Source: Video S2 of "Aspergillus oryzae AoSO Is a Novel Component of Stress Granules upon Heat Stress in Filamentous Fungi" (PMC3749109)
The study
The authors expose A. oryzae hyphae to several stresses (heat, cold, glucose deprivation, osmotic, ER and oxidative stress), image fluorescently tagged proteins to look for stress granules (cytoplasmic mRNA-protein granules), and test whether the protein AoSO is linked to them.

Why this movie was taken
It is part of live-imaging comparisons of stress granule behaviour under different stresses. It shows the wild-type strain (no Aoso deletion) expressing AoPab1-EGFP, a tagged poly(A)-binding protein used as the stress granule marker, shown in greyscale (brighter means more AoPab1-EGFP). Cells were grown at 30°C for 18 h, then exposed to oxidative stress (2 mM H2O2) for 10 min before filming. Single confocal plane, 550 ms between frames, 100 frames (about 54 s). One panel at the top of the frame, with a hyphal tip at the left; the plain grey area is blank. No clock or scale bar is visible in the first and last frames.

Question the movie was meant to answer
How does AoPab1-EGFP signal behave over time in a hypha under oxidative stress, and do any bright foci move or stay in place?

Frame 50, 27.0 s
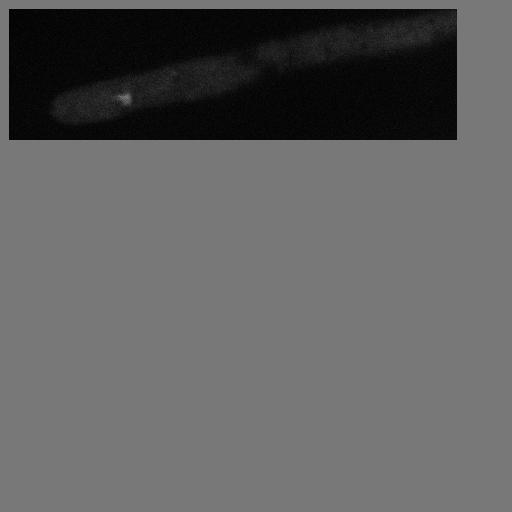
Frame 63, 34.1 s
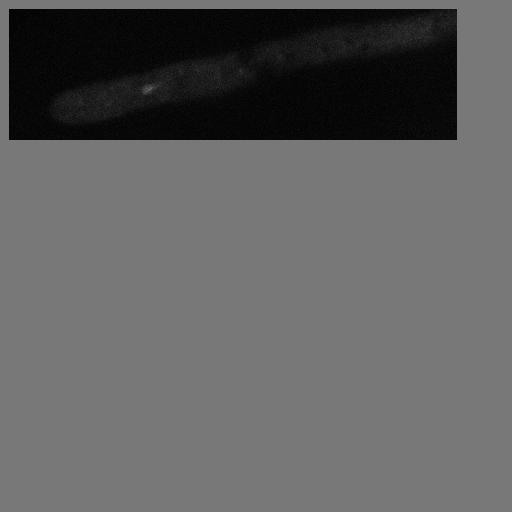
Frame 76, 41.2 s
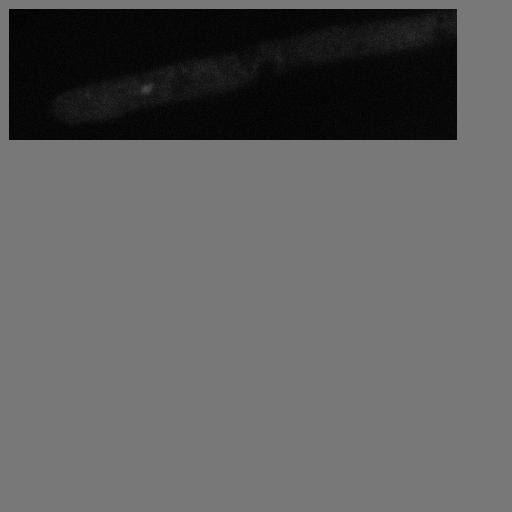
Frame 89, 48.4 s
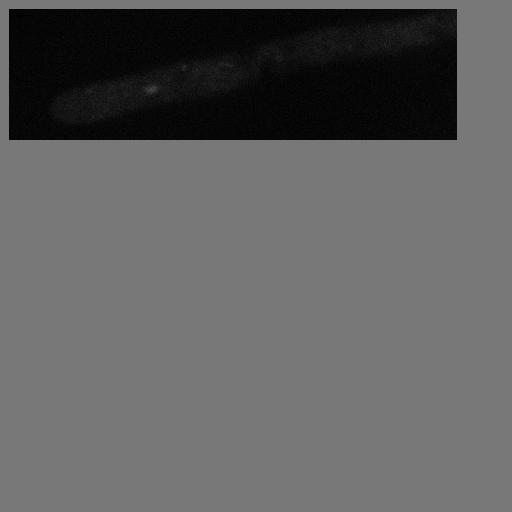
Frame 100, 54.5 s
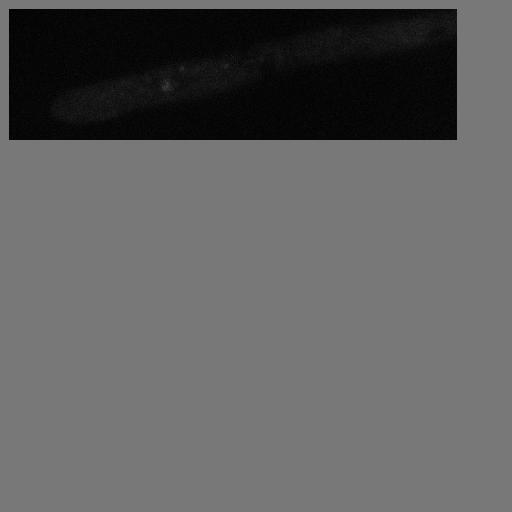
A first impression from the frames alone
The granule is drawn into a long thread and slips back when the thread disappears. Seen: a leading extension lengthens from about 34 s until, around 37-38 s, it reaches roughly one hyphal width ahead. It then fades, the body becomes compact, and the granule slips tipward until about 42 s. Inference: this is how a viscoelastic condensate, or a linked cluster of granules, should behave if pulled at its leading edge and then let go. The time course of slip and rounding could in principle report the granule's mechanics in a living cell. A thin cargo tubule carrying AoPab1, or tilting through the plane, could also look like this.

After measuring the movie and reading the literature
Stress granule throws out a thread, then reverses
In one stressed fungal cell, a moving clump of RNA-binding protein once grew a thin forward thread for about five seconds and, as the thread vanished, moved about one micrometre backwards at a steady pace; whether the thread's loss caused the reversal is untested.

The causal tests cannot be run: this is one granule, one hypha, one plane and one colour, without a track or membrane label. What follows is one event, in 1 of 4 movies.

A bright AoPab1 granule leaves the tip of an oxidatively stressed A. oryzae hypha. At about 34 s it grows a thin leading strand. The strand is real: visible in raw frames 63-72, and near the granule about 4-6 standard deviations above the same path earlier, falling to nothing between frames 72 and 73. It holds ~15% of the body's excess signal. At its longest it reaches or passes the focus ahead, about a hyphal width by eye, less by a strict threshold.

The slip is real too. The body stalls during frames 66-72, then moves 8.9 px tipward by frame 77 with ~0.3 px jitter and no drift, the same with a core-only tracker.

Whether this is elastic recoil cannot be told. Against it, the slip does not slow down before it stops (line SSE 0.35, exponential 0.51 over frames 72-77), and rounding mostly precedes the slip. But over frames 72-79 the small-sample criterion favours the exponential (AICc 16.8 versus 21.0). I lean to transport in both directions, at about 45%.

The link between thread and slip is weak. Two reversals occur; one of two follows a leading thread. The other, frames 12-16, decelerates like recoil yet has no leading thread. Two sustained elongations occur; one of two precedes a slip, the other a forward run of 15.4 px. Elongation does not predict speed.

A fragment may have moved on: excess appears successively farther forward in frames 69-70, 71-72, 73-75 and 81-85. Away from the bright thread, forward minus reverse score peaks at 0.199, against 0.152 for the largest control window, only a modest margin on a path chosen afterwards. The body shows no matching loss, and other foci share the line.

The three other movies contain no travelling granule and cannot decide. The paper reports only dynamic, long-distance movement; its figures, including both H2O2 panels, show compact foci. The nearest paper opened shows stress granule division at ER contacts in human cells; Pab1 complexes move both ways in Ustilago hyphae. What is left as new, after ten keyword searches, is one hyphal granule with a forward strand followed by a tipward reversal. Its mechanics cannot be read from this movie.

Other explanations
1. Viscoelastic recoil after release (first reader; ~20%). For: order of thread loss then slip. Against: no deceleration, rounding precedes the slip and reverses at f75. Not excluded: constant-tension tether, or the AICc result above. Note that the other reversal in the movie, f12-16, DOES decelerate (-5.3, -3.0, -1.2, -0.3), recoil-like, but has no leading thread.
2. AoPab1 on a membrane tubule/ER strand, or small mRNPs streaming on a track past the granule (~20%). For: discrete foci use the same line before and after. No membrane label to test.
3. Out-of-plane lobe or separate focus passing through the plane (~10%). For: shape and total signal vary through the movie. Against: a narrow line for nine to ten frames with unchanged hyphal outline.
4. Slip unrelated to the thread (overlaps with all of these). Reversals: 2 in the movie (f12-16 and f72-77), 1 of 2 preceded by a leading thread. Sustained elongations (aspect ratio >=1.7, 3-frame mean): 2 (f32-48, f64-69), 1 of 2 followed by tipward slip; the first was followed by +15.4 px forward. Elongation does not predict speed, r -0.16 to 0.09. The first reader's refuting condition, a slip without a thread, is thus met about as often as not.
5. Artefact (~5%): no duplicate or spliced frames, no drift, foreground not saturated here; ~4.5-fold bleaching normalised. Compression texture is visible.

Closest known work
Nearest: PMC10088059 (opened in passages): stress granules and P-bodies divide in human cells at ER tubule contacts. Same: active-looking division of RNP granules. Differs: no forward thread or directed reversal, not hyphae.
PMC3132543 (opened): review; dynein and kinesin localise to stress granules and act in assembly/disassembly. Differs: no thread or slip in passages read.
PMC10191439 (opened): stress granules behave as viscoelastic, irregular bodies by shape fluctuation. Differs: no pulling event.
PMC6890474 (opened): RNA granules hitchhike on lysosomes. Differs: carrier transport, no match for thread/slip in passages read.
PMC10688622 (opened): Pab1/Rrm4 mRNPs move bidirectionally on endosomes in Ustilago hyphae. Differs: transport mRNPs, not stress granules.
PMC4522596 (abstract only): yeast stress granules solid-like.
Left as new: one hyphal stress granule showing a forward strand followed by a steady tipward reversal.

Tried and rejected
Drift and centroid bias from thread loss: rejected as causes of the slip. Coupling of elongation to speed: none. Loss of body signal matching a fragment: not seen. My first forward-path score and its shuffle p=0.001 are withdrawn as evidence: they included the bright thread and broke autocorrelation; the distal-only test replaces them. My earlier claim that a constant-velocity run clearly beats an exponential is narrowed because AICc over f72-79 goes the other way. First kymograph used a wrong midline, replaced; contiguous length in f96-100 of a check is invalid.

